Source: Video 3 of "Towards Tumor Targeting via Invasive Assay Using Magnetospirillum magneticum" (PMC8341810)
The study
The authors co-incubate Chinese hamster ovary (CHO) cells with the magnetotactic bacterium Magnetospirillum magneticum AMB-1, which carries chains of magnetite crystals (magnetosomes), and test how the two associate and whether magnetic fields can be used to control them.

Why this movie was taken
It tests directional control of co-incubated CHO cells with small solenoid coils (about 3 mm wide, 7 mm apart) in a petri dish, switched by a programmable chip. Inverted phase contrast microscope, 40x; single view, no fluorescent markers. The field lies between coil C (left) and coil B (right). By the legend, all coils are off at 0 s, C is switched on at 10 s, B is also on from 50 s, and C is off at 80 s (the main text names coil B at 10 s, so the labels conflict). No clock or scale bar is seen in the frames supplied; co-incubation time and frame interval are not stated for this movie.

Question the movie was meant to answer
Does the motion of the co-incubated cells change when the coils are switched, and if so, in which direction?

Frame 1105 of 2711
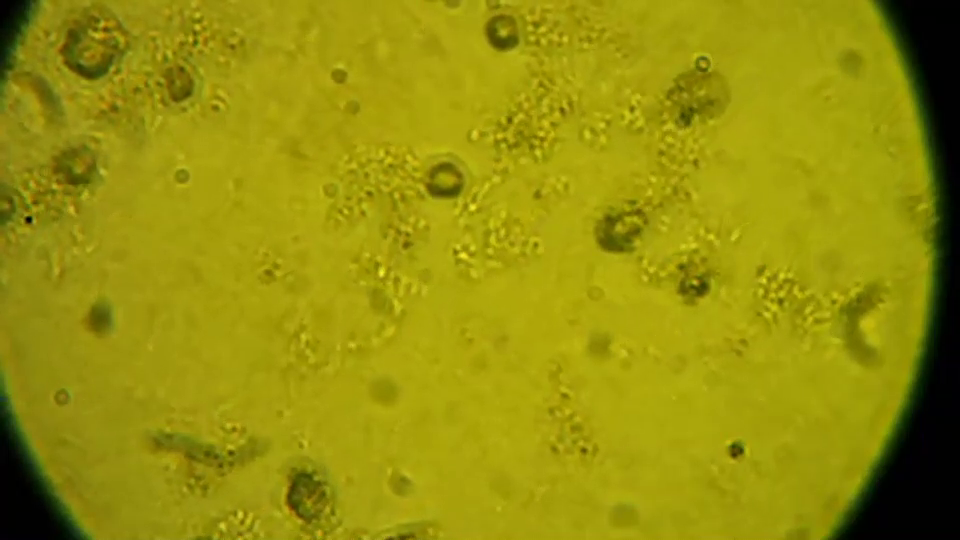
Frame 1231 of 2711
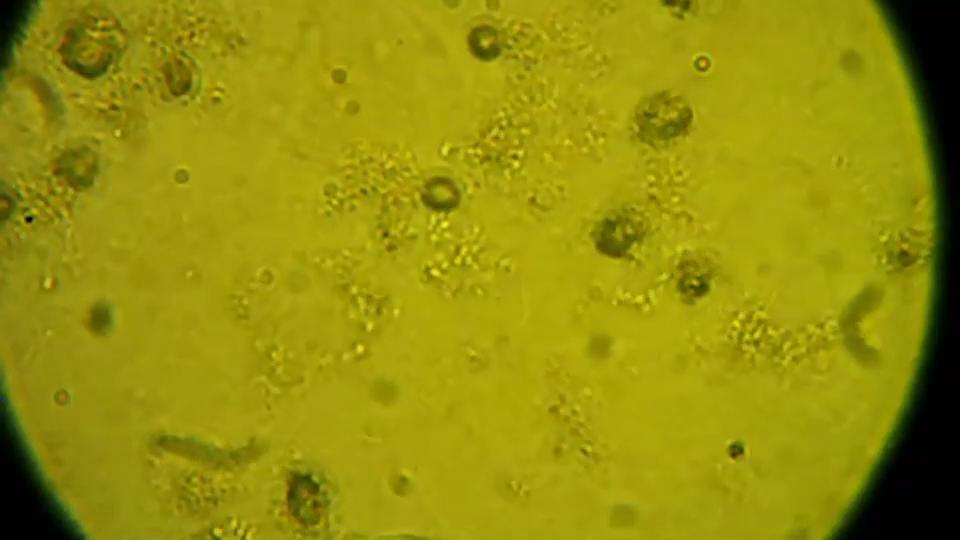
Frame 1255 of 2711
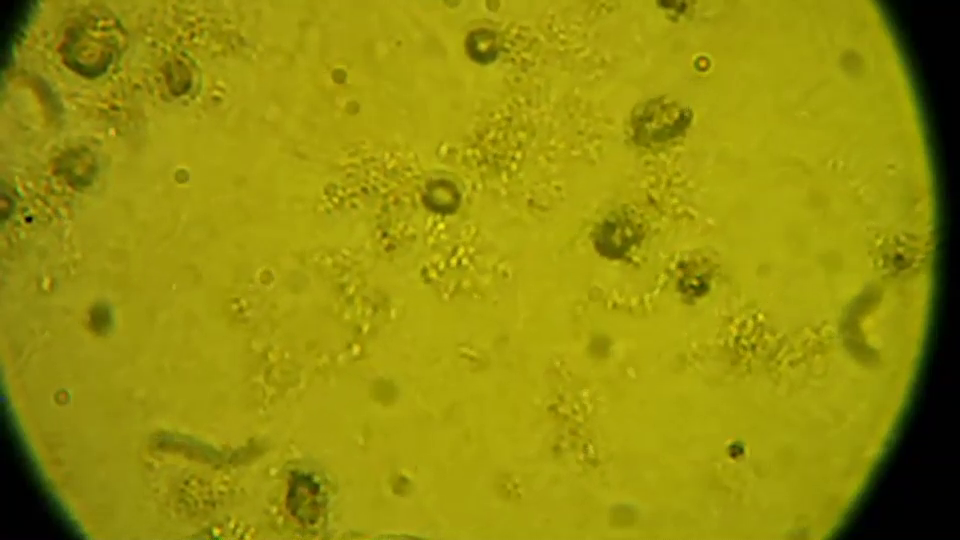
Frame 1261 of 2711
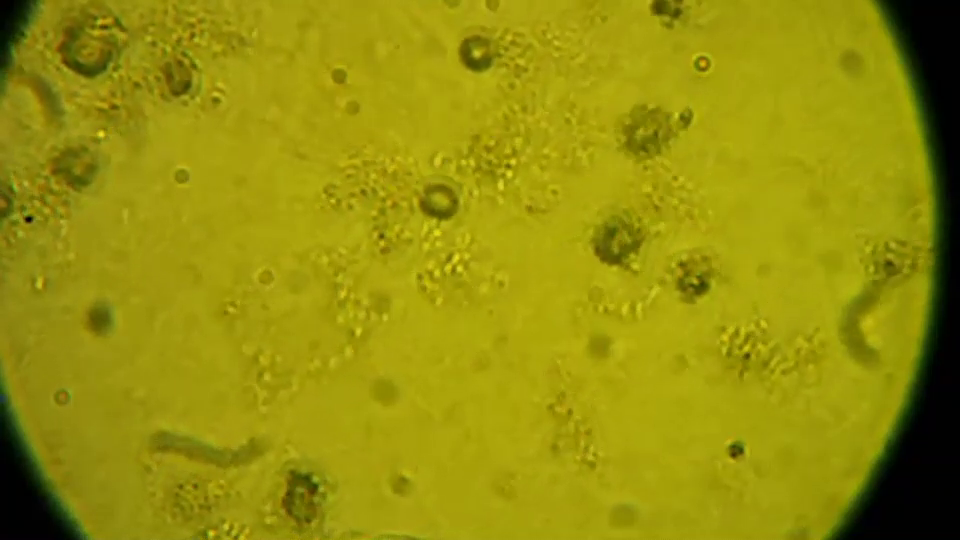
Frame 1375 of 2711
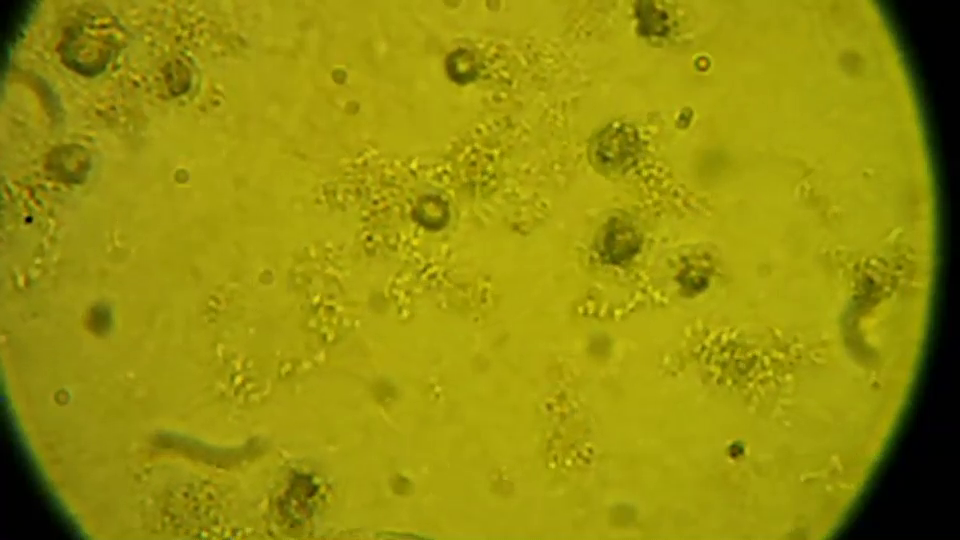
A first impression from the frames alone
Loose bodies roughly retrace their slanted inbound paths after the reversal, across the coil axis as well as along it. Seen: up to about frame 1547 both bodies move toward C and down the field. After the turn they move toward B and back up the field, and by about frames 2165-2245 they lie close to where they were around frames 1105-1231. Knowledge: in slow viscous flow, passive bodies retrace their paths if the flow reverses with the same pattern. Inference: a new pull from B along the coil axis has no obvious reason to undo the cross-axis displacement. Retracing therefore suggests that one flow pattern changed sign, although a two-dimensional field gradient that also flips cannot be excluded. This evidence separates the explanations better than the timing does.

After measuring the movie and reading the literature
Two drifting clumps do not truly retrace
When drifting clumps and cells stop moving left and start moving right, the two clumps said to retrace their tracks come back along different lines, because the up-down part of the drift changed earlier than the left-right part; only one of the two ends close to where it was.

Limits first: there are no beads, coil log, field map or field-off run, so the cause of the motion cannot be tested here. The paths can.

Clumps and cells drift left and down between two coils, then right. The first reader saw two clumps end near earlier places and argued that retracing means one flow pattern changed sign. The left-right reversal is real: 6 of 6 jitter-tested bodies turn within frames 1576-1631, as the kymograph also shows. Of the two named bodies, one returns to within about 7 px of its frame-1231 place; the loose patch returns sideways but lies 36 px higher.

The paths differ. Both named clumps stop descending early, at frames 1351 and 1441, and climb while still going left. At equal x they return 27-41 px and 10-15 px above their inbound line; a third clump returns 51-62 px above. A palindrome of the inbound segment gave at most 2.4 px in the same tracker, so a true retrace would have shown. That makes 3 of 7 usable bodies off path at every distance measured, and 6 of 7 when followed to frames 2461-2601. The seventh, lower_small, shows no gap but moved only about 18 px.

The velocity field agrees, with exceptions. From early inbound to outbound, 4 of 26 grid cells come close to a flip (median turn -131 deg); from late inbound, 56% of 32 do. Pooled direction passes left, then up-left, then right. I cannot say that the drift never stops: the upward speed at the turn differs from zero in only 1 of 3 regions. Outbound drift also nearly stalls around 1901-2101.

A changing bulk flow is my leading guess, at even odds. Leftward drift is present from the first frames, when coils are said to be off, but the reversal does follow the nominal B switch, and the frame rate is assumed. A simple hand-over between two pulls fits poorly (26 of 28 overlapping cells) but is not excluded. The camera is fixed. Video 4, the one comparable movie, shows no retrace but is weak evidence.

The paper reports left, center and right only; I found no tracks in its text passages, Figs 1-2 or supplement text. Verdict: reversal confirmed, endpoint return true for 1 of 2, retracing refuted for both named clumps, and the inference drawn from it falls.

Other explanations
1) One flow pattern changing sign (first reader): predicts coincident paths. Against: gaps of 10-62 px in the patch, left patch and dark-cored body against a control of at most 2.4 px; 4 of 26 cells flip from early inbound. For: 56% of 32 cells are near a flip from late inbound; lower_small has no gap. Probability for the whole 1105-2245 window: 0.04.
2) Hand-over from a C pull to a B pull: 26 of 28 turn-phase and 88% of 32 mid-phase cells are not non-negative sums of their own inbound and outbound vectors. Weak, since grid cells overlap and come from few bodies, the outbound field is only a proxy for B, and coil geometry is unknown. The nearly axial outbound drift also fits a B pull. Probability 0.15.
3) Magnetic drive with pole switching (Methods) or a third coil, with flow: 0.25.
4) Swimming bacteria as main carrier: ring-like cells turn with the clumps; 0.05.
5) Stage or camera shift: rim and fixed ring stay put; below 0.02.

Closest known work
Nearest: PMC8341810 (source, opened): same movie, reports only the along-axis reversal; what is left is the path shape. PMC7419309 (opened, passages): AMB-1 makes its own convection cells in a uniform field; same species, but capillary, dense culture, no coil switching. PMC7644619 (opened, passages): heat-driven convection carries beads and Jurkat cells; laser heating, not coils. PMC10016748 (opened, passages): AMB-1 swarms steered by a rotating field; no host-cell drift. PMC13029549: abstract only. Six searches found no use of retracing as a test in this system. Nothing new is claimed beyond a negative check of this movie.

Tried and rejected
Phase correlation and templates on rod, spot and black dot as fixed marks: poor scores, replaced by rim and small ring. Video 4 run out of memory, rerun. Lumpy-cell tracks derailed. Recording gaps as cause of the hooks rejected. My earlier statement that the drift never passes through rest is withdrawn after the bootstrap. Opening the supplement's images failed.

